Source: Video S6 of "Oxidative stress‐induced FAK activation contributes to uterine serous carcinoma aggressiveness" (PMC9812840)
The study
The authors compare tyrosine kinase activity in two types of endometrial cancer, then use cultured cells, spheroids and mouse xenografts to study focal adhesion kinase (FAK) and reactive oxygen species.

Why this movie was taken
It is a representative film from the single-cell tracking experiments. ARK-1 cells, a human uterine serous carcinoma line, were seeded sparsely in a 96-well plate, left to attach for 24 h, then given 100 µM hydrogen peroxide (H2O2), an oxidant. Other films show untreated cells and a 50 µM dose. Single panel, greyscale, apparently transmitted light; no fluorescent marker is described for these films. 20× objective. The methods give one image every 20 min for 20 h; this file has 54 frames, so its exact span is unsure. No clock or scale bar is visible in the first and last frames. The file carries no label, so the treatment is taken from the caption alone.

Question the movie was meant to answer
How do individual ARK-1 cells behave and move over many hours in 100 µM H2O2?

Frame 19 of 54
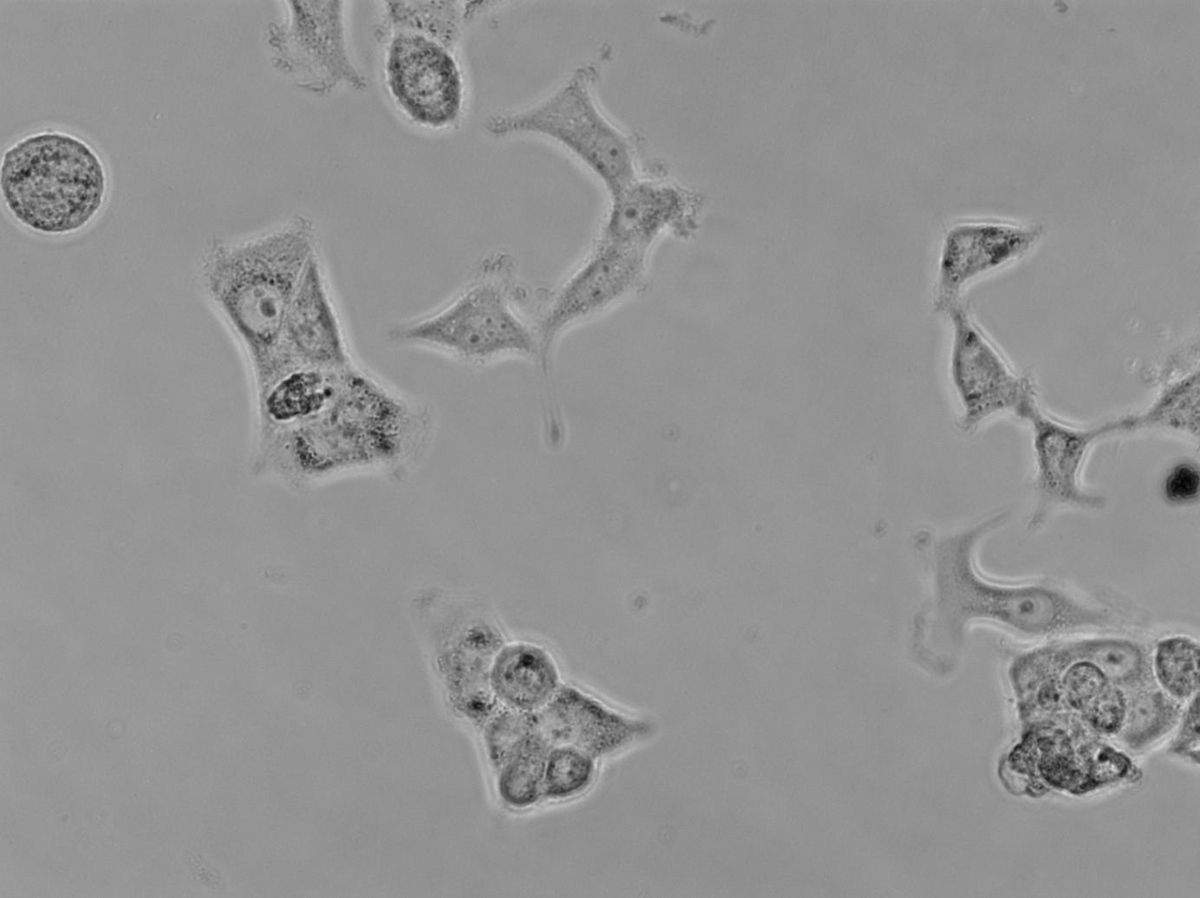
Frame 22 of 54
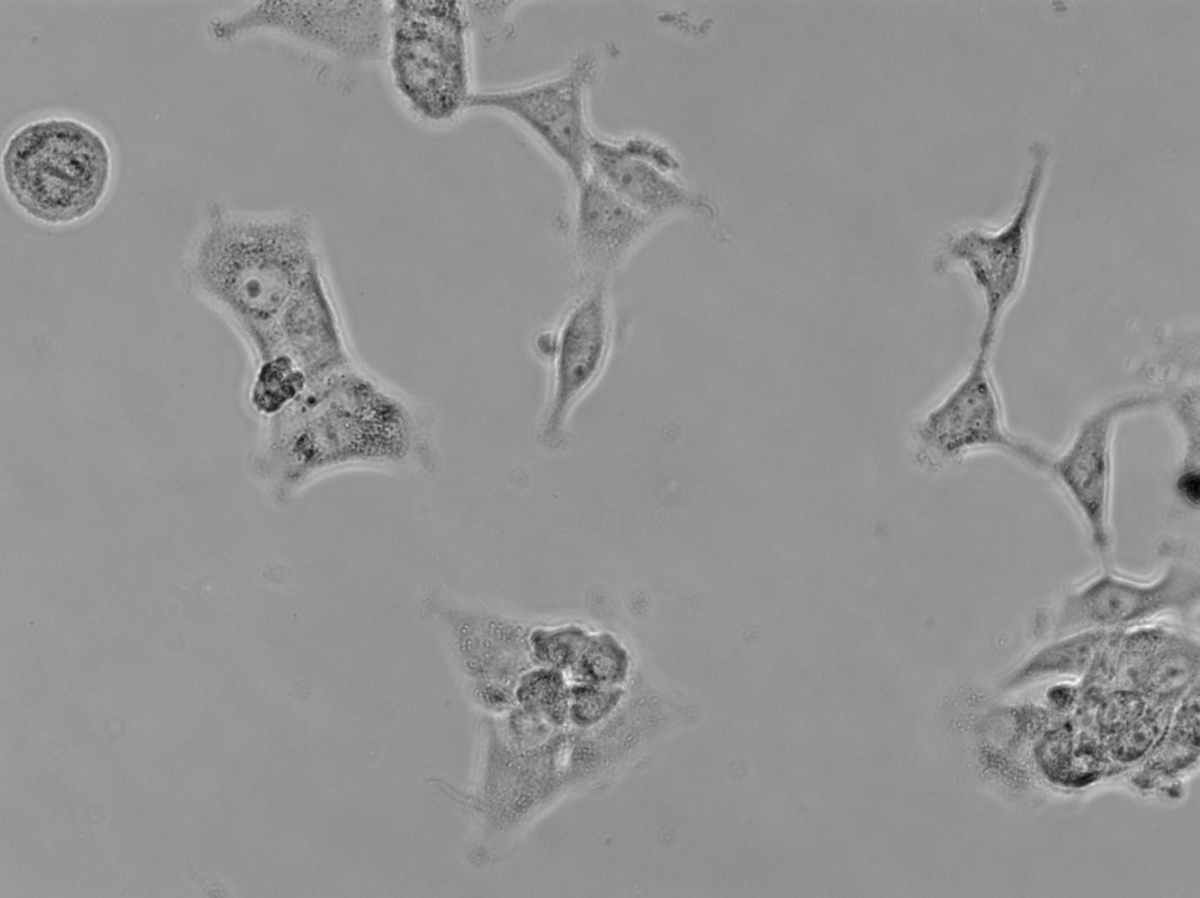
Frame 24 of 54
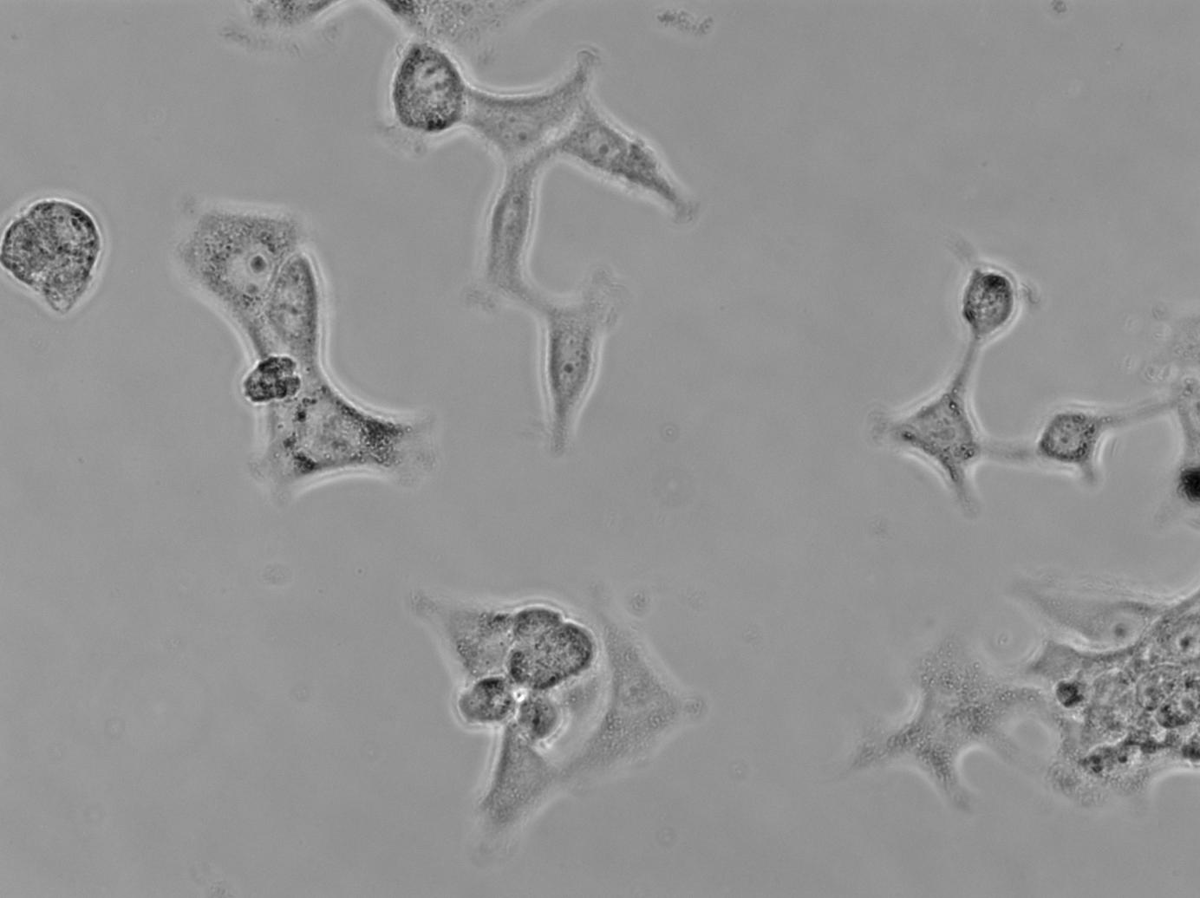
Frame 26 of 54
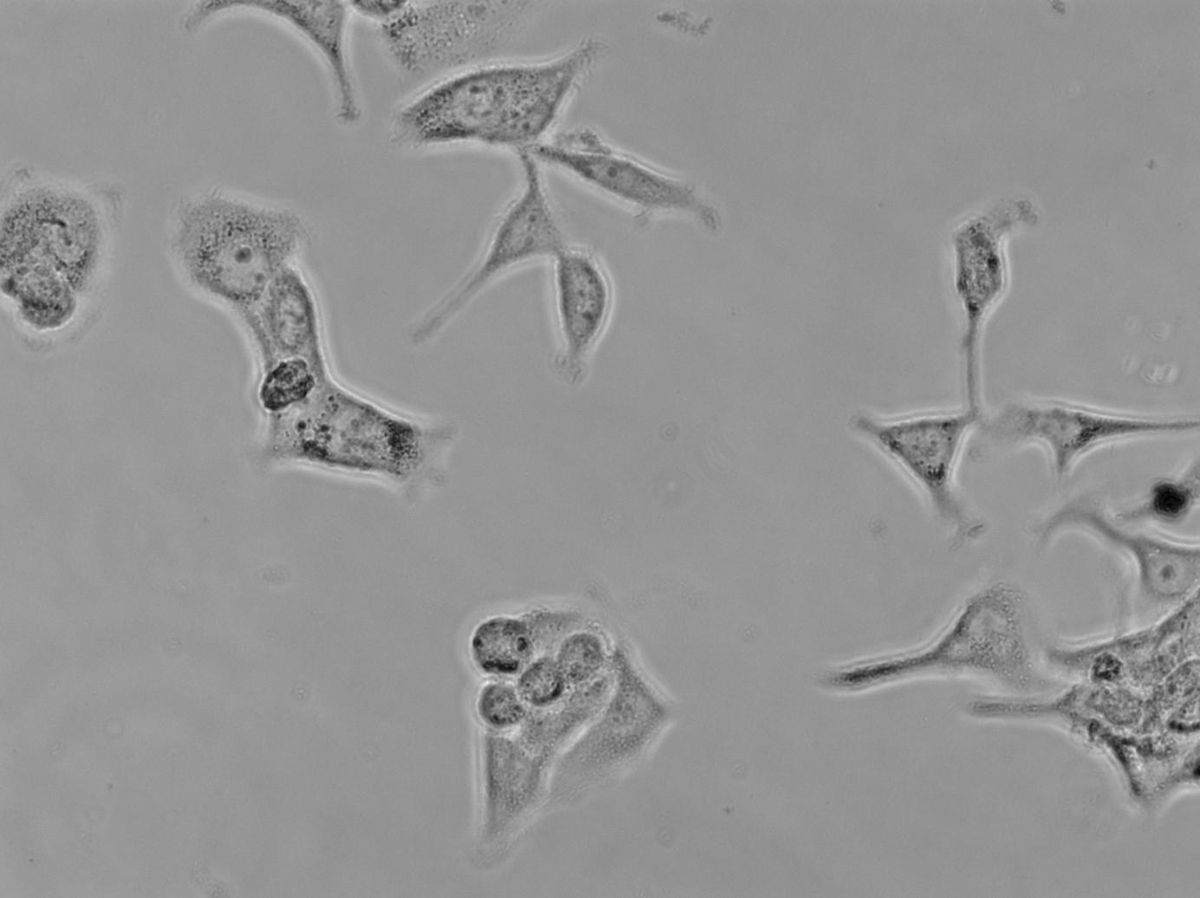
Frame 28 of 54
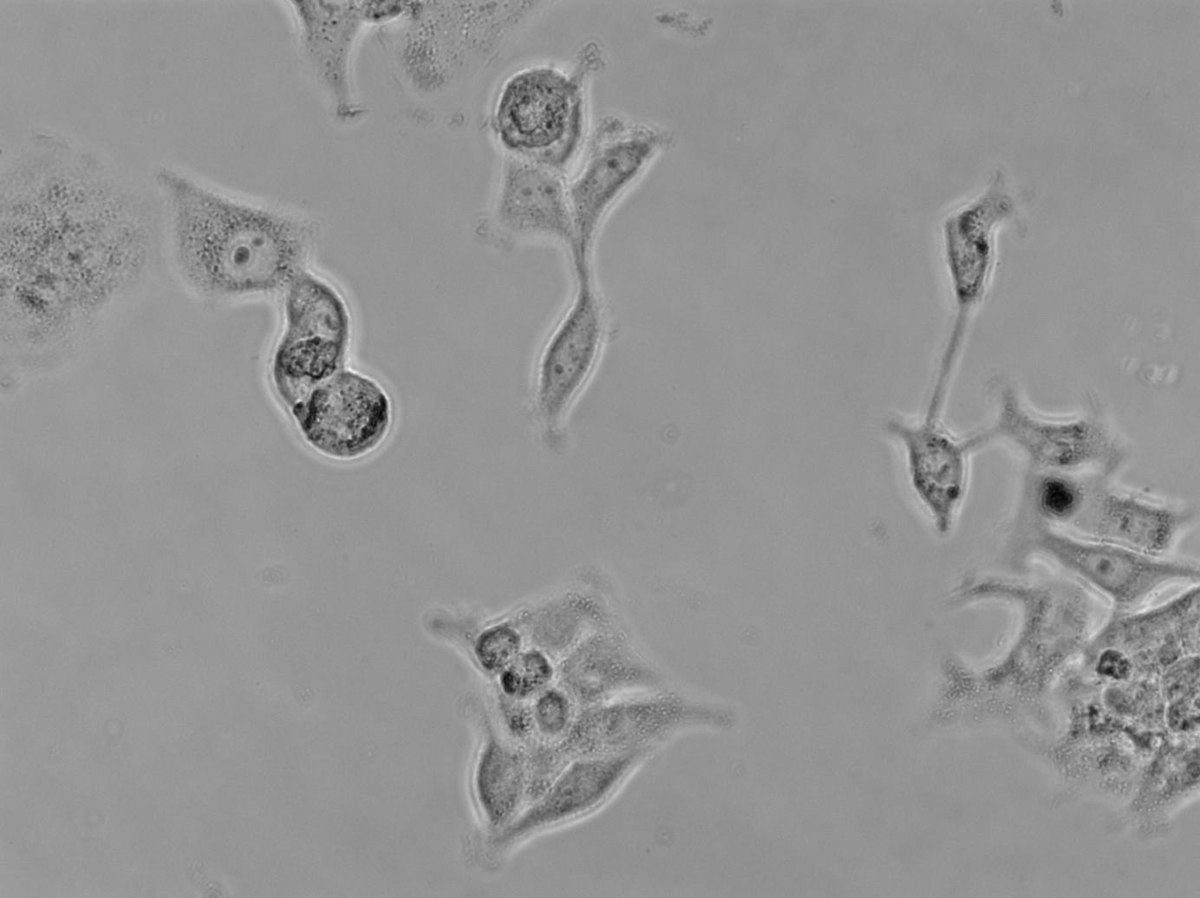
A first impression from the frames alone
Binucleate cell enters one mitosis, blebs into many lobes, then spreads again as one very thin sheet with several nuclear regions. Frames: two nuclei at 16-17, a sphere at 19-20, bar-like bands at 22, a flower-like ring of lobes at 23, a compact body with a side lobe at 25-26, and one broad thin sheet from 28 to the end. No separate daughter is seen leaving. Inference: both nuclei shared one, possibly multipolar, mitosis, and the furrow regressed, which would raise ploidy. The cell was binucleate beforehand, so peroxide need not be the cause. Lobing all around the cortex at exit, instead of one furrow, is the most unusual step.

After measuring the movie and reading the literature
Two-nucleus cancer cell probably fails to divide
In one film, one very large cancer cell with two nuclei rounded up, lined up what looks like a single chromosome plate, blebbed, and then probably spread out again as one cell with about three nuclei, an already known kind of failed division.

What cannot be tested comes first. There is no DNA or membrane marker, so segregation, a hidden boundary and final ploidy stay open, and the count is one cell of one.

A large flat cell at the left edge shows two nuclear clearings from the start, clear by frames 13-18. It rounds at frame 18 into a sphere 98-99 px across. Four other cells in the film that rounded and visibly split in two measure about 61-72 px, so this cell has about 2.8-4.2 times their volume. A single dark bar turns from 72 to about 27 degrees over frames 20-22. Both nuclei therefore seem to share one mitosis, although a T-shaped bar at frame 20 leaves a tripolar plate possible.

The first reader saw lobes instead of a furrow. At frame 23 I find blebs plus two opposed notches roughly where the turning bar points. The evidence is mixed: the overall outline narrows by only about 5%. A furrow may have started, but it was shallow. The cell then compacts, carries one small lobe at 25-27, and flattens from 28.

At frame 25 body and lobe together hold 1.04 of the sphere's volume, with a 95% range of 0.74-1.25. Half the cell did not leave the field; a quarter might have. The final sheet has about three nuclear regions and no recognised membrane, but it is cropped and has unresolved arcs. I put failed division at about 72%, with a very unequal division as the main rival at about 17%.

In the 50 µM film one large mononucleate cell blebbed yet divided, and its boundary became visible. So blebbing does not mean failure. Five of five other films gave no clear repeat; two ambiguous look-alikes were in untreated controls. Nothing here supports a peroxide effect.

The paper does not report this. It tracked only non-dividing cells, and Fig. 5, Fig. 3 and the supplement text show no such event. The nearest paper I opened, PMC5355243, filmed and counted cytokinesis failure from mitoses of binucleated cells after asbestos; PMC6721694 describes related fates after heat. What remains new is one unmarked example in ARK-1. DNA and membrane markers at 2-5 minute intervals would decide it.

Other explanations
(1) Very unequal or tripolar division, the lobe being a small daughter beside or under the large one: about 17%. For: T shape at frame 20, lobe distinct through 25-27, unresolved arcs at 32-40. Against: no gap or recognised boundary opens in frames 28-54; single bar at 21-22.
(2) Ordinary two-cell division with an overlooked boundary: about 7%. For: the S5 cell also blebs, re-compacts and spreads as a continuous-looking patch. Against: no two equal lobes at 24-25. I had thought S5 was better focused; a Laplacian measure does not support this (main 3.4-7.8, S5 2.0-4.4), though granules and contrast also change that measure.
(3) Part of the cell lost over the left edge: about 3%; half disfavoured, up to a quarter not excluded.
(4) Two overlapping single-nucleus cells from the start: about 1%; they round as one smooth sphere with one bar.
Mitotic slippage without anaphase is a failure route included in the 15% above: chromosomes are not followed past frame 22.

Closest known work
Nearest, opened: PMC5355243 (passages). Live imaging of human bronchial and mesothelial cells lists 'cytokinesis failure from mitoses of binucleated cells' as a class; 32% and 44% of binucleated cells entering bipolar mitosis under chrysotile fail again. Same: binucleate cell, one common mitosis, failed cytokinesis. Differs: agent, cell type, cytoplasmic bridge regression, large counts. Left as new: only one unmarked example in ARK-1.
PMC6721694 (passages opened): heat-stressed cancer cells; polyploid cells from cytokinesis failure or fusion later divide bipolarly or multipolarly. Differs in agent and line.
PMC9957731 (abstract only): giant cells in high-grade serous carcinoma with karyokinesis without cytokinesis and restitution multipolar endomitosis; closest tumour type.
PMC4891019 (abstract only): cytokinesis regression after chrysotile.
PMC8065111 (abstract only): polar actin control in cytokinesis.
PMC5680555 (abstract only): oxidised photoreceptor segments and cytokinesis failure in retinal pigment cells.

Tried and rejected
First segmentation script gave no output, replaced by a check. Texture masks include the halo, so they were used only to find candidate spheres and for the frame-23 outline, where the waist was weaker than by ring fit. Fits dropped: frame 7 (53.7 px, overlap), the 74 px cell (not mitotic), and the frame-19 cell near (512,677) (62 px, fit centre shifted, division not established). My earlier 'about 10%' volume error was too small; refitting gives 0.74-1.25. My earlier statement that S5 was in better focus failed a sharpness measure. Failure rate by dose was not computed: one certain binucleate mitosis. Spread area was not used, because the sheet is cropped. S1 frames 66-72 may be overlapping cells and S4 frames 12-26 a clump, so neither counts as a repeat.

